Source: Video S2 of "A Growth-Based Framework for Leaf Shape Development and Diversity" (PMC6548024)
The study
The authors follow growing leaf primordia of two related plants, Arabidopsis thaliana (simple leaves) and Cardamine hirsuta (leaves divided into leaflets), cell by cell, to learn how amount and direction of growth and differentiation create leaf shape.

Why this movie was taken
It shows leaves in which patterning of the leaf edge is disturbed: A. thaliana and C. hirsuta treated with 10 µM NPA, an inhibitor of polar auxin transport, and A. thaliana cuc2-3 and pin1 mutants. Sequences are labelled in the frames; their order and layout were not fully checked. The abaxial leaf epidermis was imaged by confocal microscopy every 24 h and cells were segmented. Colours are not fluorescence but a heat-map of area extension, from blue (0%) to dark red (300%), averaged over each cell and its neighbours. Images were morphed together, so frames between daily time-points are interpolated. The clock is in hours (144.0 h in the last frame). The scale bar there is 250 µm. The movie opens with a title card.

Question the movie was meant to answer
How is growth distributed over the leaf surface, and how does it change with time, when edge patterning is disturbed?

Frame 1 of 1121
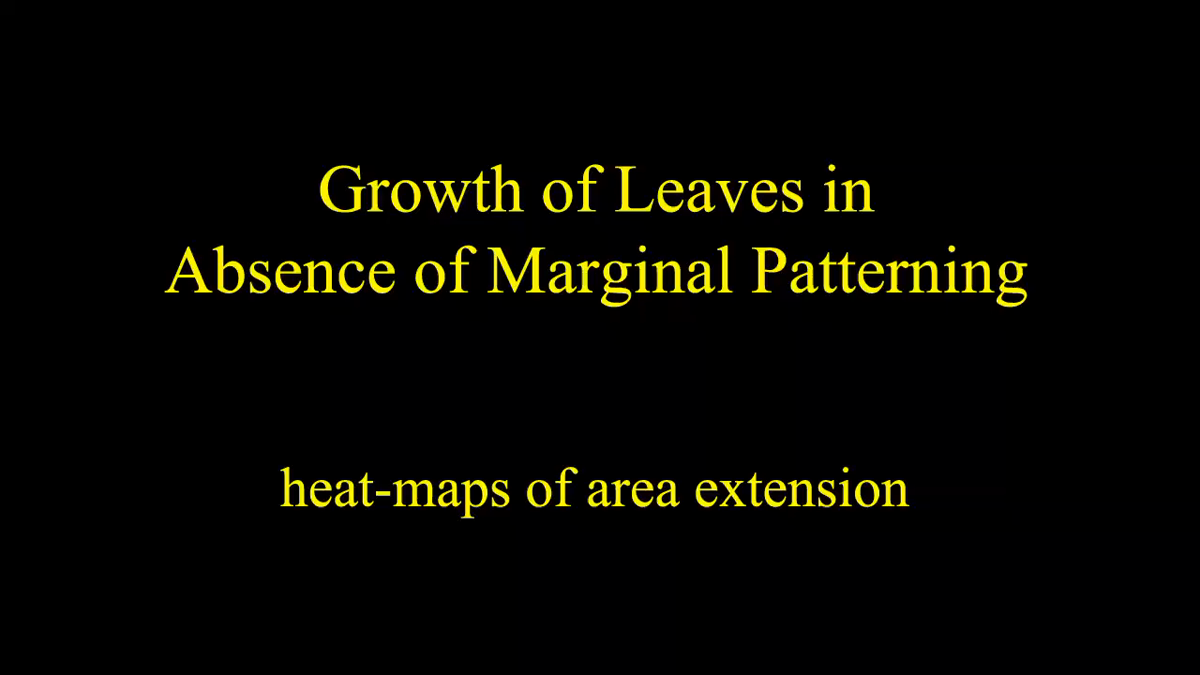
The system is the abaxial epidermis of a young leaf primordium, a sheet of cells locked together by shared walls, so that leaf shape must come from how much, in which direction and for how long each cell expands. In wild-type Arabidopsis and Cardamine, earlier work shows that the PIN1 transporter carries auxin along the leaf edge and converges it at spaced maxima, where outgrowth is promoted. CUC2, a transcription factor active between these points, restrains local growth and helps to orient PIN1. Repeated along the margin, this interplay makes serrations in Arabidopsis and contributes to leaflets in Cardamine. Beneath it runs a broader programme in which cells generally stop proliferating and differentiate from the tip toward the base.

The experiment removes the edge pattern, by blocking auxin transport with NPA or by losing CUC2 or PIN1 function, and asks what growth distribution remains. If the tip-to-base programme is largely independent of the margin, fast expansion should probably persist near the base while the tip slows, giving a smoother outline.

No leaf is visible yet: the title card announces only growth without marginal patterning, mapped as area extension, so the tissue's starting state cannot be judged.

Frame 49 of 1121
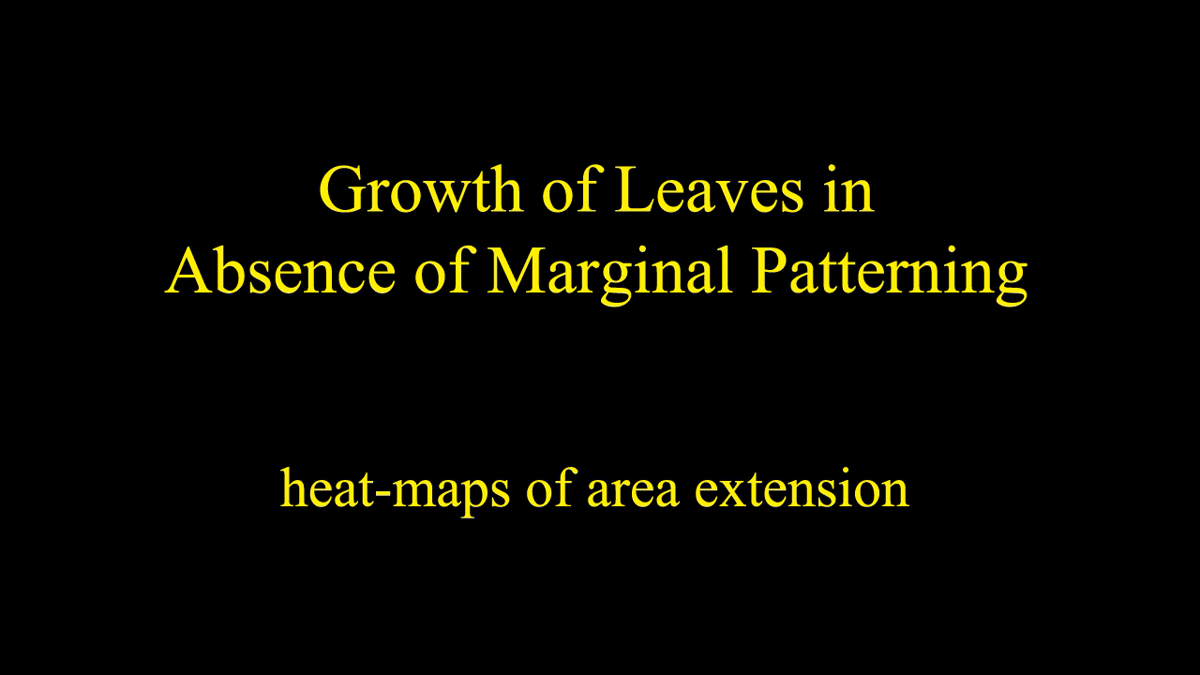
No leaf has appeared yet: the title card is unchanged through this interval, so the epidermis has shown neither growth nor slowing, and the prediction of lasting basal growth in a smooth-edged leaf is still untested.

The announced measure does set what the coming maps can tell us. Area extension reports how much a patch of epidermis enlarges as turgor stretches its walls and the walls yield. It does not by itself report division, because a new wall splits a cell without adding area, nor direction, because lengthening and widening can give the same value. A fast-growing region could therefore hold small proliferating cells or larger cells that are differentiating and expanding, and cell size and shape will be needed to tell these apart.

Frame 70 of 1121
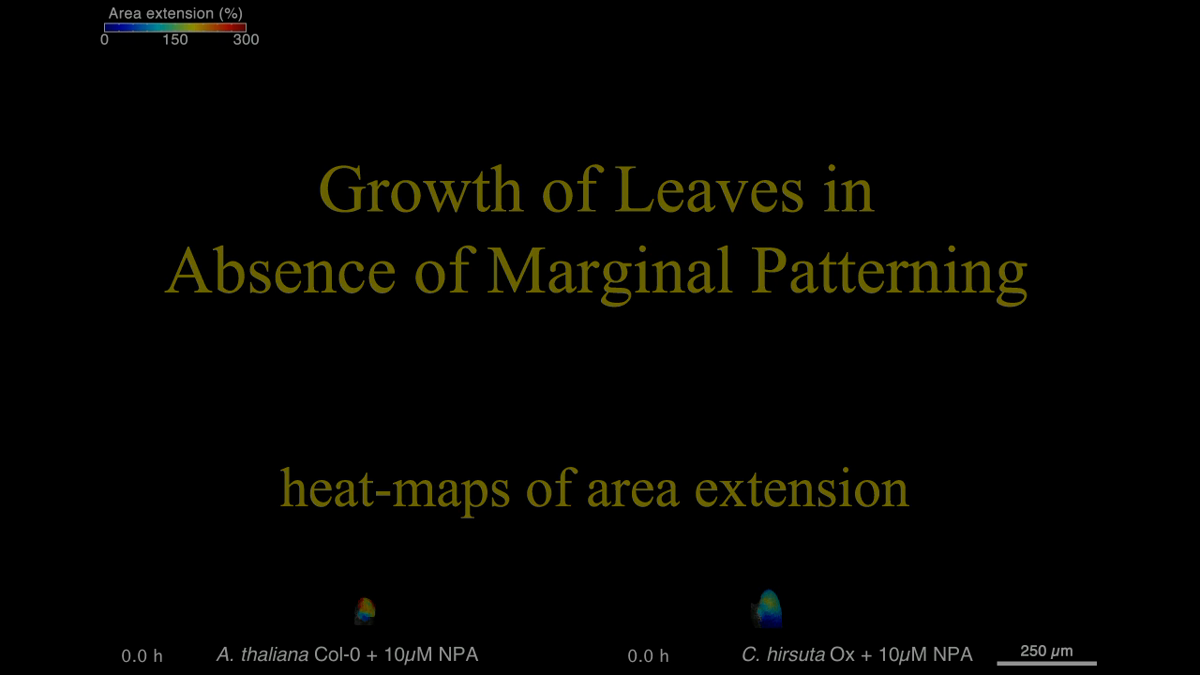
At their starting point, both NPA-treated primordia already distribute growth unevenly, with distal cells enlarging faster than cells at the base. The Arabidopsis primordium, roughly 70 µm tall, reaches about 200–300% extension near its tip and far less at its base. The Cardamine primordium is a little larger and grows more moderately, fastest in its distal half and almost not at all at its base. Blocking auxin transport therefore has not abolished a tip-base difference. The slow basal cells probably lie near the boundary with the meristem or in the future petiole, where growth is commonly restrained.

My expectation of fast growth near the base and a slowing tip does not fit this earliest stage; if that pattern comes, it must develop later. The lower Cardamine rate could reflect species or stage. Both outlines are smooth, but such young primordia would probably lack serrations or leaflets anyway. The clock stays at 0.0 h, so no growth has unfolded yet.

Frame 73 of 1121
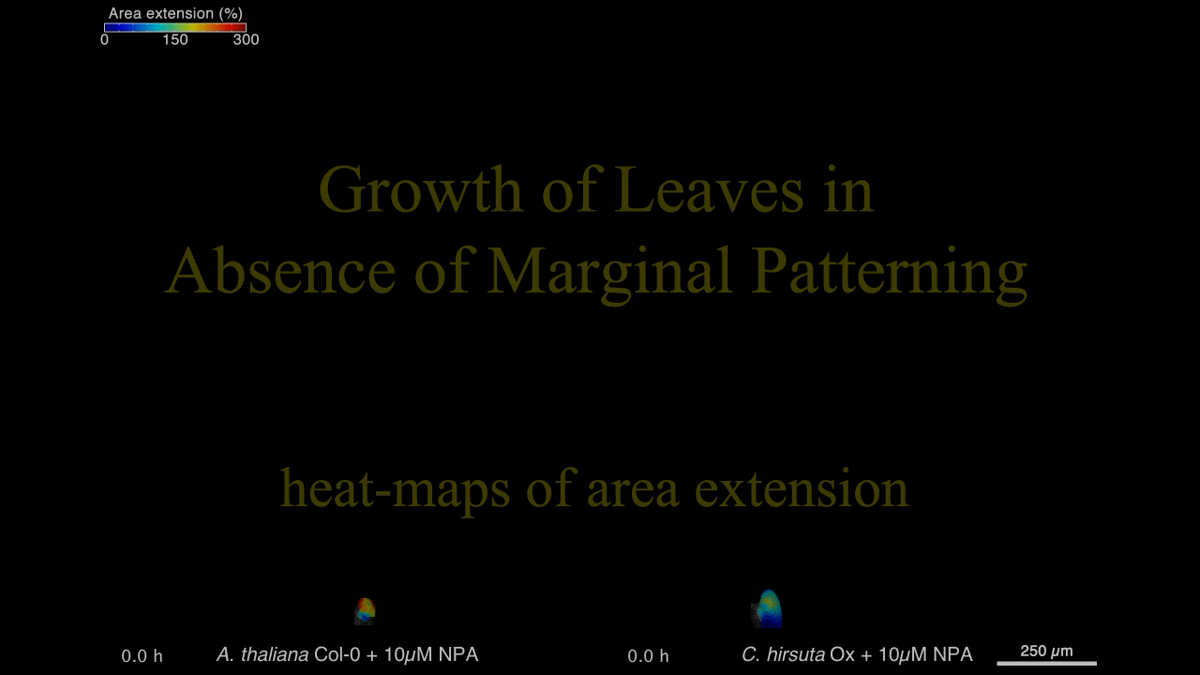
Neither NPA-treated primordium has changed: both clocks remain at 0.0 h, and the same outlines and distal-high, basal-low growth maps persist while the display fades in. This confirms the starting pattern but adds no evidence about how growth develops.

Because no earlier time-point is shown, these maps probably report the expansion each patch is about to undergo over the next day. If so, 200–300% extension means that distal Arabidopsis epidermis will triple or quadruple in area, doubling roughly every 12–15 h. Walls yielding that fast must also gain new material, or they would thin and weaken. In young leaves, cells usually divide alongside such expansion and so stay small, but division cannot be judged here. Whether the fast zone stays distal or moves toward the base as tip cells mature remains to be seen.

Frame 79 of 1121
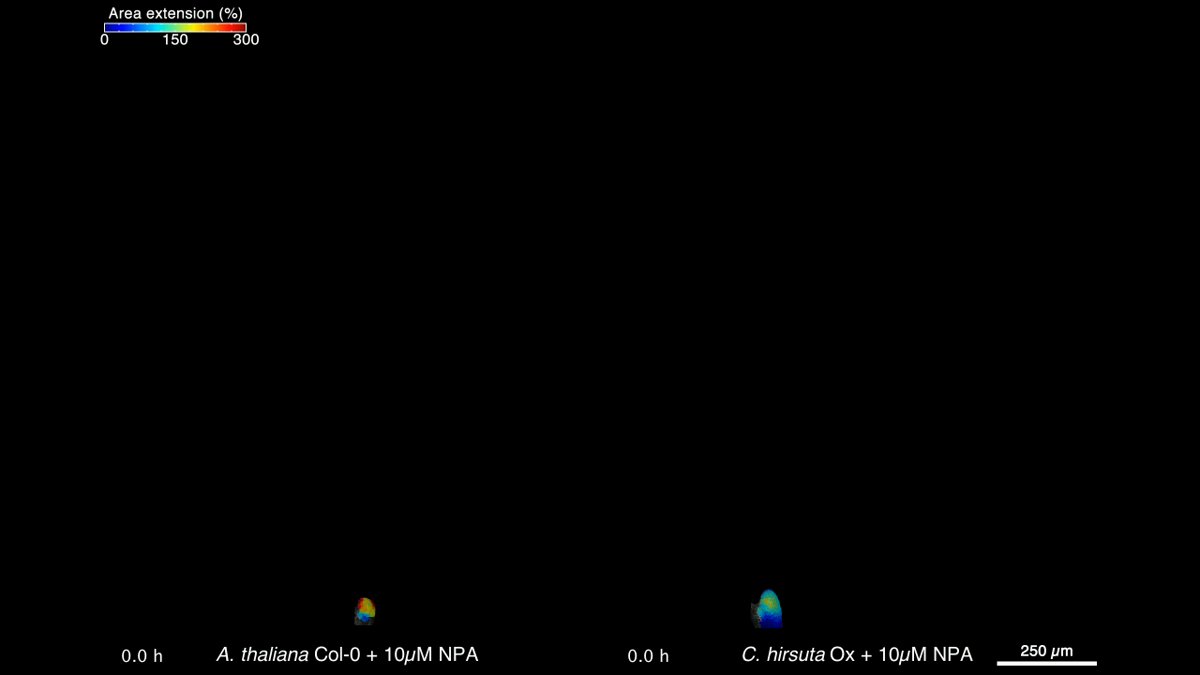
Neither NPA-treated primordium has grown or changed its pattern: both clocks still read 0.0 h, and expansion remains highest distally and lowest at the base while the title disappears. The same starting state is being held, so this interval adds no evidence about where growth goes next.

The fast distal expansion fits with what NPA is known to do. Structural work shows that it binds PIN proteins and blocks auxin export, so it disrupts the placing of auxin maxima without directly removing auxin or the cells' ability to respond to it. Epidermal cells can therefore probably keep loosening their walls and expanding, while the margin loses the spaced cues that would make one stretch of edge outgrow its neighbours. These maps alone cannot show how completely transport is blocked; a persistently smooth margin at later stages would be better evidence.

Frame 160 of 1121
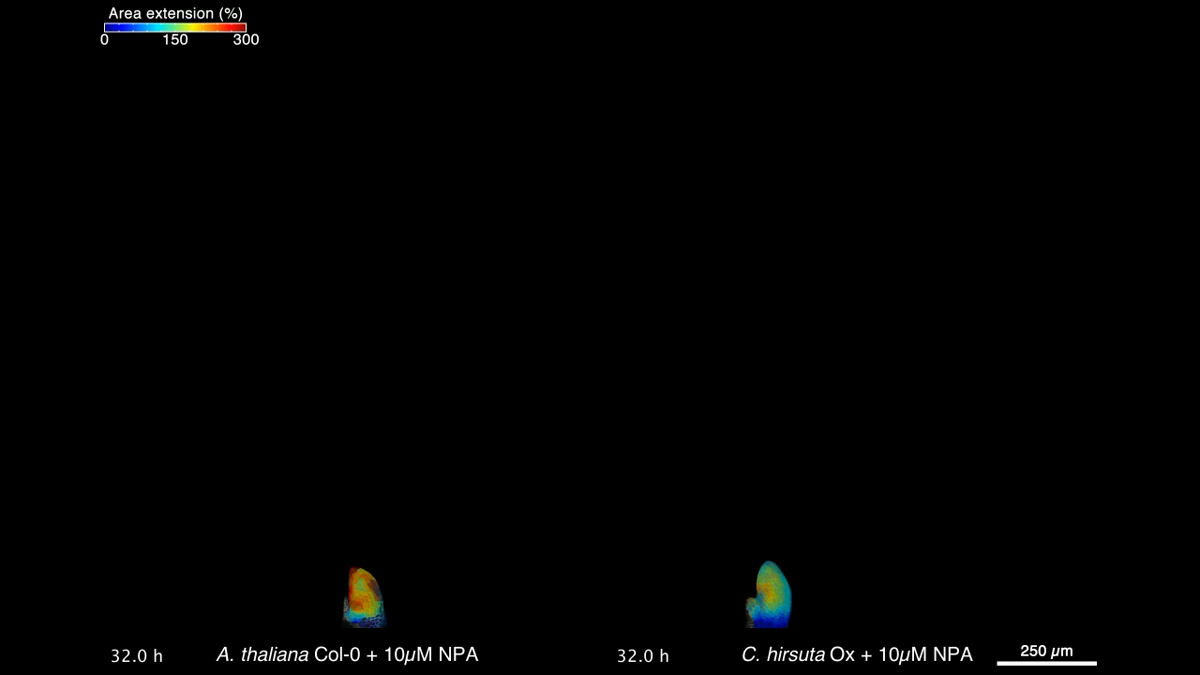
Both NPA-treated epidermises have kept expanding broadly over 32 h, without any spaced outgrowth along the blade edge. The Arabidopsis leaf has roughly doubled in length, from about 70 to 150 µm, and its visible area grew about threefold in the first day alone, as expected if patches triple or quadruple daily. Its fastest cells, near 300%, flank a somewhat slower midline, most clearly at 11–25 h. The flanks are probably building the lamina while the future midrib lags, so edge growth persists without being divided into discrete peaks.

The Cardamine leaf has lengthened less, from about 100 to 170 µm. Its fastest cells, at roughly 150–200%, lie in the middle of the blade, below a slower tip and above a base that barely expands. The tip was already slower at the start and has since sped up, from roughly 85–100% to about 120%, so nothing here yet points to distal maturation. The small lobe beside its base is probably a stipule, but a lateral outgrowth cannot be excluded. At this age, smooth margins remain weak evidence for lost patterning.

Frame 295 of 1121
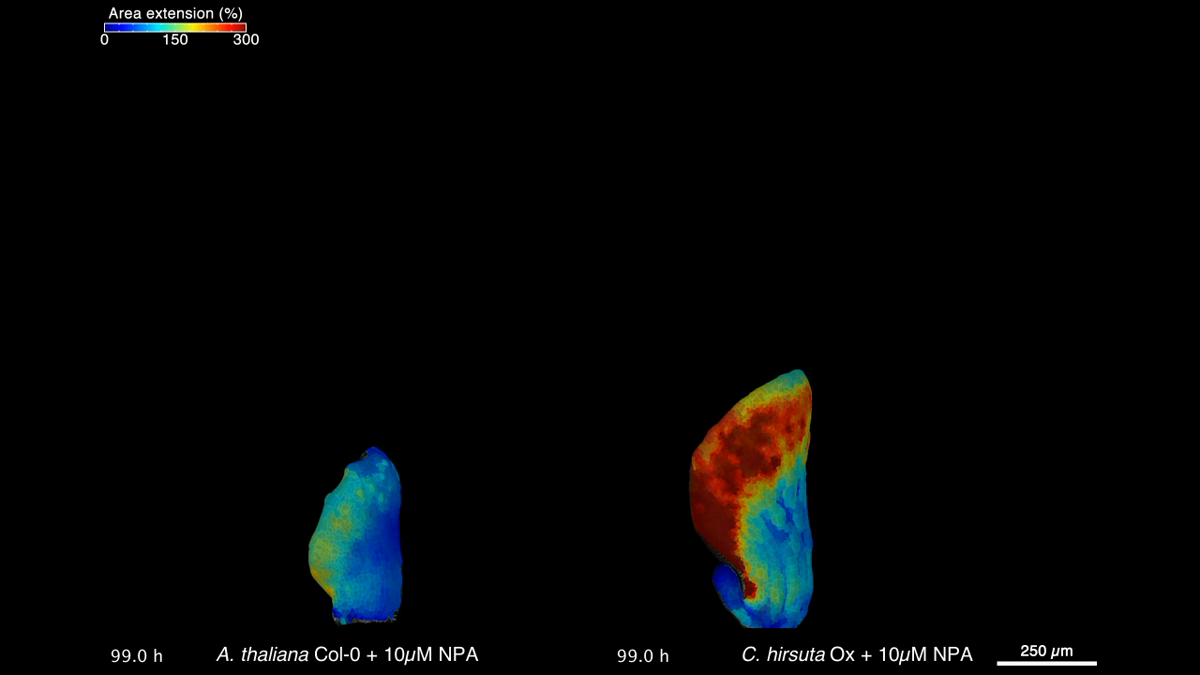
The two NPA-treated leaves have diverged: Arabidopsis epidermis is slowing while Cardamine blade epidermis accelerates. In Arabidopsis, slowing spreads from the tip and midrib side, leaving the fastest cells (about 140–200%) along the proximal margin; the leaf still reaches about 440 µm. This now fits the expected tip-to-base programme, probably as distal cells mature, and indicates that it does not need normal auxin transport.

In Cardamine, growth first rises in the proximal flank near 40 h, then spreads through the blade, reaching 300% or more by 99 h and a length of about 650 µm. The distal blade speeds up too, until only the extreme tip lags. Beside this blade, the probable midrib and petiole expand slowly, so the flank bulges sideways. The margin grows as one continuous zone without leaflets. In the study's recording of untreated Cardamine, two separate fast foci have already become leaflet bumps by 96 h, on a leaf only about 400 µm long, so the smooth edge here is good evidence of lost patterning and not just of youth. The basal lobe sped up briefly, then nearly stopped, which favours a stipule.

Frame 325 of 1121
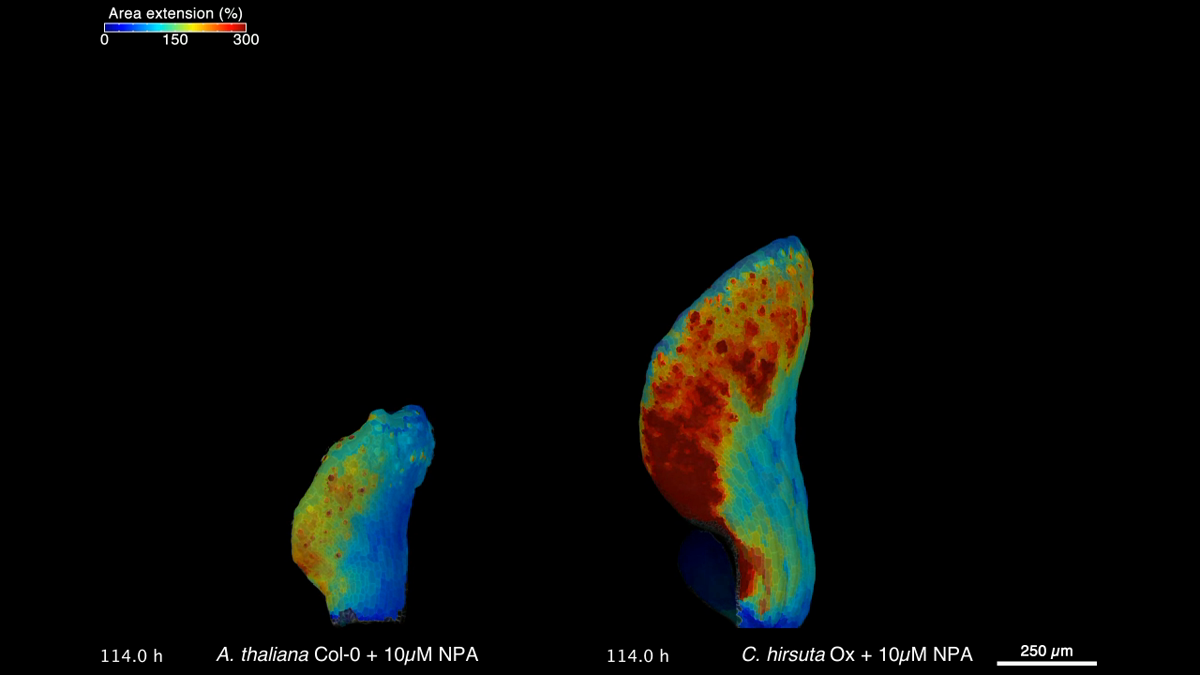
Cardamine blade epidermis is now slowing from the tip and distal margin downward, while the proximal flank still expands at 300% or more. Much of the distal blade falls to about 180–220%, and the leaf lengthens from roughly 645 to 975 µm. This is the tip-to-base slowing seen earlier in Arabidopsis, arriving later and in a larger blade. The slowing is patchy: small clusters of fast cells persist among slower neighbours, possibly stomatal-lineage cells, though identity is not marked. Beside the blade, long files of cells in the midrib and petiole expand moderately, suggesting mainly lengthwise growth.

The Arabidopsis flank has partly re-accelerated, to about 150–200% with faster spots, so its decline was not steady. Its midrib remains slow, and this mismatch probably bends the tip toward the midrib side. Neither margin forms spaced outgrowths.

The Cardamine basal lobe visibly enlarges despite a near-zero map value while fading, possibly through morphing, so its apparent arrest is weak evidence for a stipule.

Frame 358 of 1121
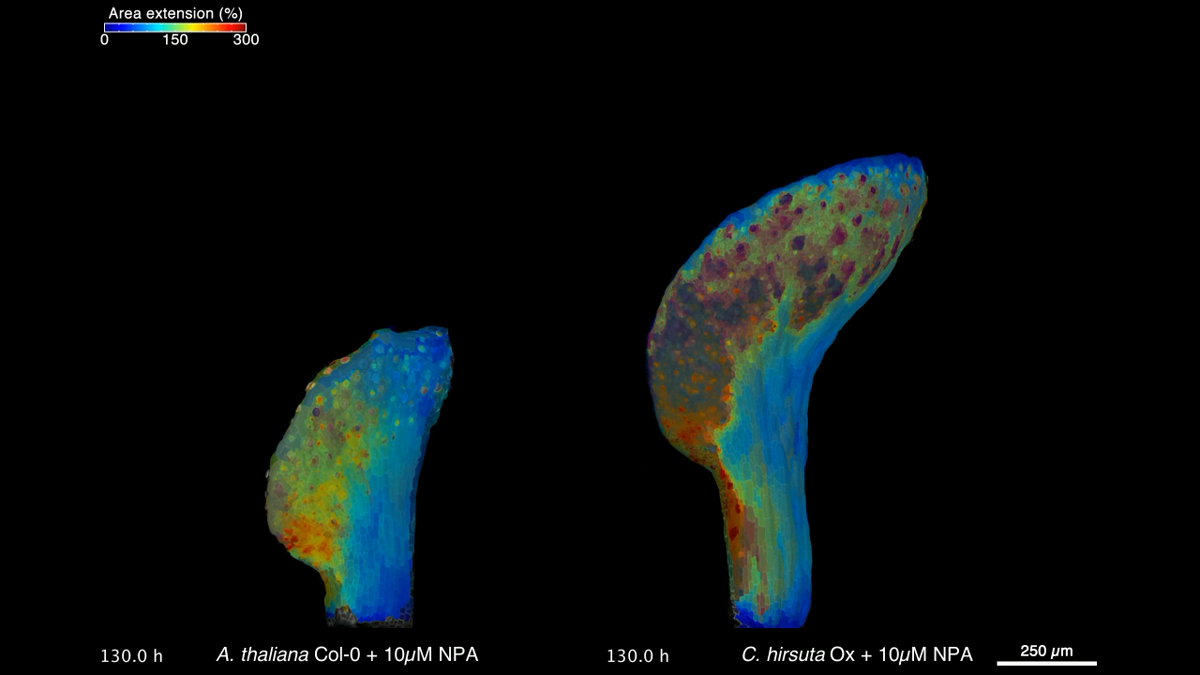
Cardamine blade growth is now slowing across most of the blade, so the fastest expansion retreats to the blade base and the adjoining petiole edge. The tip and distal margin fall to about 100% or less; mid-blade rates cannot be read exactly while one daily map blends into the next. Small fast spots emerge among slowing neighbours, probably because differentiation is not synchronous from cell to cell.

The Cardamine petiole lengthens by roughly half with little widening, as its long cell files elongate, supporting the earlier suggestion of directional growth. This carries the leaf to about 1.2 mm. The blade bends further toward the slow midrib side, consistent with unequal growth, though leaf posture could contribute.

In Arabidopsis, the flank briefly keeps accelerating, then its fastest cells (about 200–300%) concentrate near the blade base while the tip slows; the leaf reaches about 740 µm. A shoulder now separates blade from narrower petiole. Both leaves thus retain tip-to-base slowing and this proximal boundary under NPA, while the margins still form no spaced outgrowths.

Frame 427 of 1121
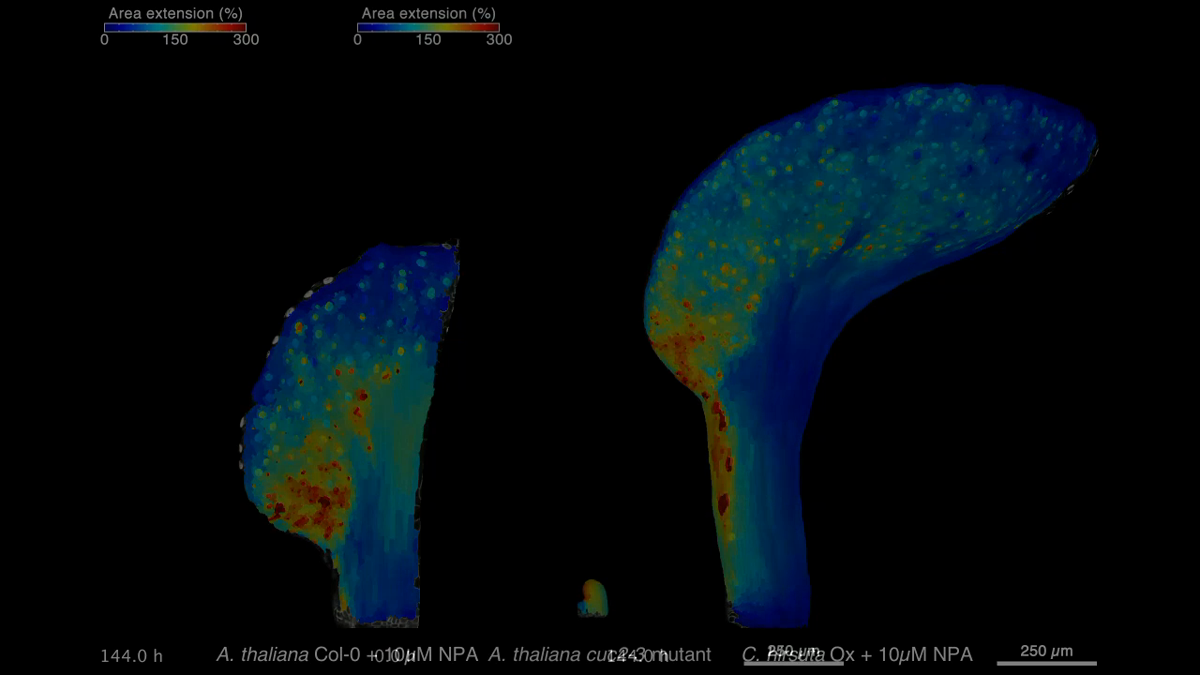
Both NPA-treated leaves end this sequence with the fastest expansion confined mainly to the blade base, while distal epidermis has slowed to roughly 50–70% per day, so tip-to-base slowing runs far without normal auxin transport although the tip has not stopped. By 144 h Arabidopsis reaches about 960 µm. The Cardamine petiole lengthens again, a fast strip (about 200–300%) persisting along its blade-side edge while the midrib nearly stops, and the blade bends further toward that slow side. The Arabidopsis midrib instead rises to roughly 100–140% in mid-leaf.

Small, rounded fast cells now stand scattered among slow neighbours; their spacing favours late-dividing or expanding stomatal-lineage cells, still unmarked. Neither margin forms serrations or leaflets. The Arabidopsis leaf ends in a straight, ragged segmentation edge, so my inference of bending there is weak. The Cardamine leaf only doubled its visible area over the last day, as the slow 144 h map implies and far less than the threefold gain the 120 h map would have forecast. Each map therefore reports the day just past; the 0 h map is the exception, showing the first day's growth in advance.

The cuc2-3 primordium now appears at 0 h, about 95 µm tall and fastest near its tip.

